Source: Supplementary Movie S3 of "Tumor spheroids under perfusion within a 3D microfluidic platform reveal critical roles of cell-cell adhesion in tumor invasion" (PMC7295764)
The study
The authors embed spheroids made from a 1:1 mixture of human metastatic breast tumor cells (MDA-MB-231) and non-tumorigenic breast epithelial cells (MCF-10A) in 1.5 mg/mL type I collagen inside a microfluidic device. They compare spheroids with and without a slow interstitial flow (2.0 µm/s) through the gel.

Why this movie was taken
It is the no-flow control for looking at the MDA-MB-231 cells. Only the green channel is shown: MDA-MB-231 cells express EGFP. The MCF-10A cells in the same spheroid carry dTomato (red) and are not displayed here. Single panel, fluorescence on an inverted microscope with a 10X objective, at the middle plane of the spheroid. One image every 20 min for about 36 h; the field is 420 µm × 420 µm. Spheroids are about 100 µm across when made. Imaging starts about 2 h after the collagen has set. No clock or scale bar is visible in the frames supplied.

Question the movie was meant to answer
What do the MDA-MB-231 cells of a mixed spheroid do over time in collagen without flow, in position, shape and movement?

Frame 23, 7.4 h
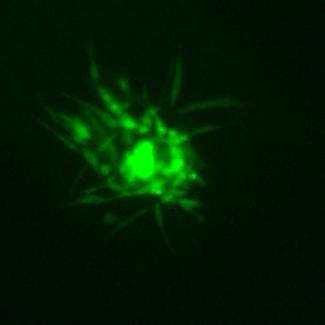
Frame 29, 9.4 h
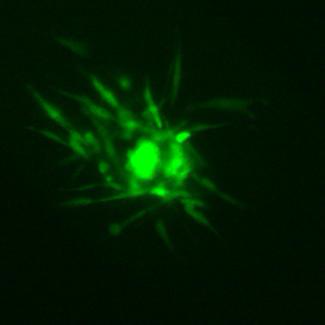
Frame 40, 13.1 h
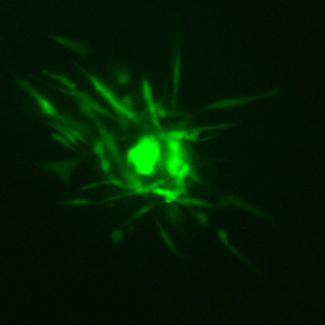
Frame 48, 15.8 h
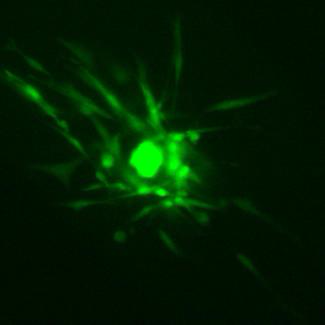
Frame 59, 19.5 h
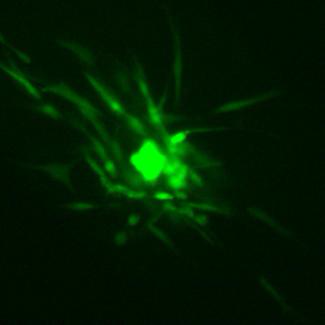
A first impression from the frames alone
Supposedly weakly cohesive cells form a smooth, sharply bounded core. Seen: as the rim disperses, the core shrinks until about 7 h, takes on a smooth oval to round outline by 14-16 h, and persists to the end without progressive loss. A dark cleft separates it from EGFP cells on its right until about 16 h. Established: MDA-MB-231 cells have little E-cadherin, and differential adhesion would put the more cohesive MCF-10A cells inside. Inference: the round core looks held from outside, perhaps by an undisplayed MCF-10A shell, giving an inverted arrangement in which the less cohesive cells are trapped inside. Tumor cells would then split early into escapers and captives. Core compaction or saturation could also produce the smooth outline.

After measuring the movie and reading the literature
Tumor cells left inside an epithelial spheroid
In both no-flow spheroids whose tumor cells were filmed (2 of 2), a compact bright patch of tumor cells about 40 µm across stayed for 36 hours while others crawled away; in the one filmed in two colours (1 of 1) the patch lay within the projected outline of the normal-like epithelial cells, but whether those cells enclose it in depth or hold it there is untested.

What is missing comes first: the MCF-10A channel of this spheroid, depth information and unsaturated images do not exist here, so a shell around this core, complete enclosure and mechanical holding are untested.

What is seen: as the rim of the no-flow spheroid disperses, a bright patch of MDA-MB-231 cells remains. It is smallest at about 11 h, roundest at about 15-18 h, and still about 40 µm wide at 36 h. Its edge sharpens from 16 to 4.5 µm, and a dimmer gap separates it from green cells on its right until about 16 h. It is clipped, and it becomes lobed again later.

Movie S1, another no-flow spheroid in two colours, also keeps a green core (2 of 2 filmed no-flow spheroids), 1070-1350 µm2 from 7 h, though less smooth. From about 12 h red MCF-10A signal lies around it in 92-100% of directions, and at 36 h red is 217 at its edge against 145 in its centre. Its edge is a median 21-28 µm inside the red outline. This holds for 1 of 1 two-colour spheroid, in projection. Against it: at 7 h the core reached within 2 µm of the red outline, early coverage was 62-83%, there was no red dip at 0 or 7 h, and red never disappears over the core. A patch above or below the red cells is not excluded. Movie S5 cannot be paired with this movie, and would not show a hole at the core if it could.

The spheroids are not inverted. The authors selected MCF-10A-core spheroids and attribute that order to differential adhesion. During formation green cells lie between merging red clusters, so incomplete sorting is the simplest account (about 60%). The statement that pure MDA-MB-231 do not form spheroids argues against self-cohesion.

In the single flow spheroid the largest green blob falls to 339 µm2 at 19.5 h, but off-centre clumps of 571-716 µm2 appear later. Release from confinement is compatible; flow-driven motility explains it equally well. The confocal control (Fig. 3B) shows a loose green group rather than a ball.

Figs 2A and 4A picture the core without comment. Images of Figs S1-S4 were not opened, being in a Word file read as text. Nearest opened work beyond the source concerns MDA-MB-231 mixed with fibroblasts. New here is only the persistent inner patch in two spheroids: real, modest, a new case of incomplete sorting.

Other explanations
1) Nest above or below the MCF-10A mass, seen in projection (10X, NA 0.3 widefield): about 25%. For: red stays at about two thirds of rim level over the S1 core at 36 h, no dip early; no z data. Against: central position for over 25 h, later red dip. 2) Saturation and blur of thick stacked cells: contributes to the smooth edge for certain; alone it does not explain persistence at one place. Bright rim clusters resolve into cells as they spread. 3) Self-cohesion of MDA-MB-231: about 5%; authors state that pure MDA-MB-231 do not form spheroids in these conditions, but I saw no pure-spheroid movie. 4) Dead, arrested or dividing core cells: about 10%, untested; EGFP stays bright to 36 h, but there is no viability marker. 5) A truly inverted spheroid: not supported. Order is ordinary, MCF-10A inside and MDA-MB-231 outside, with an extra green patch inside.

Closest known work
Nearest opened: PMC7295764 (the source): same cells and images; reports MCF-10A core, outer MDA-MB-231 and cohesion through E-cadherin. Left as new: only the description that an MDA-MB-231 patch persists inside, in 2 of 2 filmed no-flow spheroids. PMC13684131 (opened in part): MDA-MB-231 has the lowest surface tension of its breast lines, yet stays mixed with stiffer fibroblasts, so tension alone does not predict order; different partner, no nest left behind by invasion. Seen as abstract openings only: PMC11078555 (surface tension keeps clusters compact against escape) and PMC10350096 (compression and spheroid invasion). The source's reference 47 on changing spheroid architecture was not found or read and may already contain this arrangement.

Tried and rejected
Pairing S3 green with S5 red: frame-to-frame shifts correlate 0.91/0.84 between the S1 channels but 0.37/0.33 for S3-S5, like the mismatched S1-S5 pair (0.28/0.40). They cannot be paired, so no claim rests on them. If they were the same spheroid, the shell would not be supported: red inside the S3 core is 204 against 221 around at 15.8 h and 211 against 207 at 36 h. Rejected: full inversion; bleed-through as the cause of red over the S1 core. Flow as a clean control is rejected: the largest green blob falls to 339 µm2 at 19.5 h but is 571-716 µm2 with circularity 0.68-0.86 at 24-36 h (by eye an off-centre clump); initial arrangement differed, mean brightness rose, and flow changes motility. Literature: 9 searches, titles and abstracts only, no paper on such a nest found.

